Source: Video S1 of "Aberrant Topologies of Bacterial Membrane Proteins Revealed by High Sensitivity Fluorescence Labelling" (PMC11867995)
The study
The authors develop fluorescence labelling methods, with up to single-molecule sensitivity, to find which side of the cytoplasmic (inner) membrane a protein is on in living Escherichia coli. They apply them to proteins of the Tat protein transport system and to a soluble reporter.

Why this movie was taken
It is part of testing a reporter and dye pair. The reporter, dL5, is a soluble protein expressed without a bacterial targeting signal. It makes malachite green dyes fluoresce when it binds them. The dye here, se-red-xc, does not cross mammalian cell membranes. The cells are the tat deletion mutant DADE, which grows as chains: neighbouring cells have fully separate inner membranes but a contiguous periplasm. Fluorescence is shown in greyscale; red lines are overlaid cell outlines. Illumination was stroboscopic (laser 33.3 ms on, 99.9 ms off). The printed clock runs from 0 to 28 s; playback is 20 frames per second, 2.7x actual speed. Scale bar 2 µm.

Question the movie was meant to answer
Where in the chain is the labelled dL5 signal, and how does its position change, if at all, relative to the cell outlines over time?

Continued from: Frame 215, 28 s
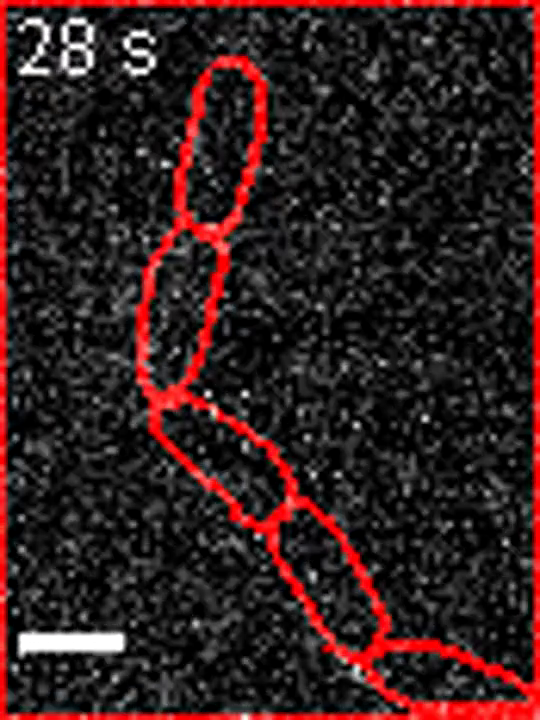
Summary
In this DADE chain, each cell has its own cytoplasm, while the periplasm continues from cell to cell. Untargeted dL5 should stay in the cytoplasm, and it fluoresces only where it meets the dye. Most cells stay dark at any moment, and the signal is mainly one mobile dL5–dye complex. It starts in the fourth cell (0–4 s), touching the third cell's flank near 1 s and visiting the fifth cell's pole at about 2.3–3.2 s. It enters the third at about 4 s and stays until nearly 18 s, repeatedly reaching both junctions and briefly the fourth cell's shoulder. It then passes into the second, visits the first from about 21 to 22 s, returns through the second to the third near 25 s and is back in the second soon after 26 s. Weaker signal elsewhere shows a second complex at times: near the first–second junction at 10 s, and in the fourth cell at about 27–28 s. Spots look compact at edges and diffuse over the cell face, as expected for fast diffusion in a thin shell.

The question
The movie answers this fairly strongly. Labelled dL5 moves rapidly within cells and from cell to cell, most likely in the shared periplasm. The best evidence is step-by-step passage at 0.13 s intervals: fourth to third at 4 s, third to second just before 18 s, second to first near 21 s, second to third near 25 s and third to second soon after 26 s. A cytoplasmic protein could not cross separate inner membranes. Edge positions support this: of 84 clear positions along the cylindrical part of the cells, only 11 lie in the central 40% of the width, where a filled cytoplasm would put about half. Blurred signal over the face is harder to detect, so that contrast is partly exaggerated. Between clear positions the typical step is about 0.7 µm in 0.13 s. Blur, noise, the second complex and possible outer-surface contact prevent proof from this movie alone.

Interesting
The cytoplasm shows no bulk signal, although dL5 is made there. The inner membrane may exclude the dye, leaving only rare periplasmic dL5 visible; low expression or earlier bleaching could also explain it. I am moderately confident. A membrane-permeant malachite green dye would reveal any hidden cytoplasmic dL5.

dL5 seems to reach the periplasm without a targeting signal. Leakage, lysis of a chain member or uptake of released protein are possible, and drifting haze outside the chain fits some release. In other work, overproducing E. coli excrete cytoplasmic proteins in a manner dependent on the channel MscL (PMC5790912), and loss of AmiA and AmiC makes the outer membrane leaky (PMC9628857), although related Salmonella mutants showed no greater ethidium entry (PMC6231687). Location is likely, route unknown. Test by comparing other untargeted proteins, removing MscL, adding purified dL5 to cells lacking it, and repeating in a tat-positive strain.

Passage through constrictions looks like a matter of chance: the complex stayed almost 14 s in the third cell while often reaching its ends, yet other stays lasted only one to a few seconds. Whether constrictions slow exchange cannot be judged from so few complexes, so confidence is low. Tracking many complexes, or photobleaching a periplasmic fluorescent protein in one cell, would measure crossing rates.

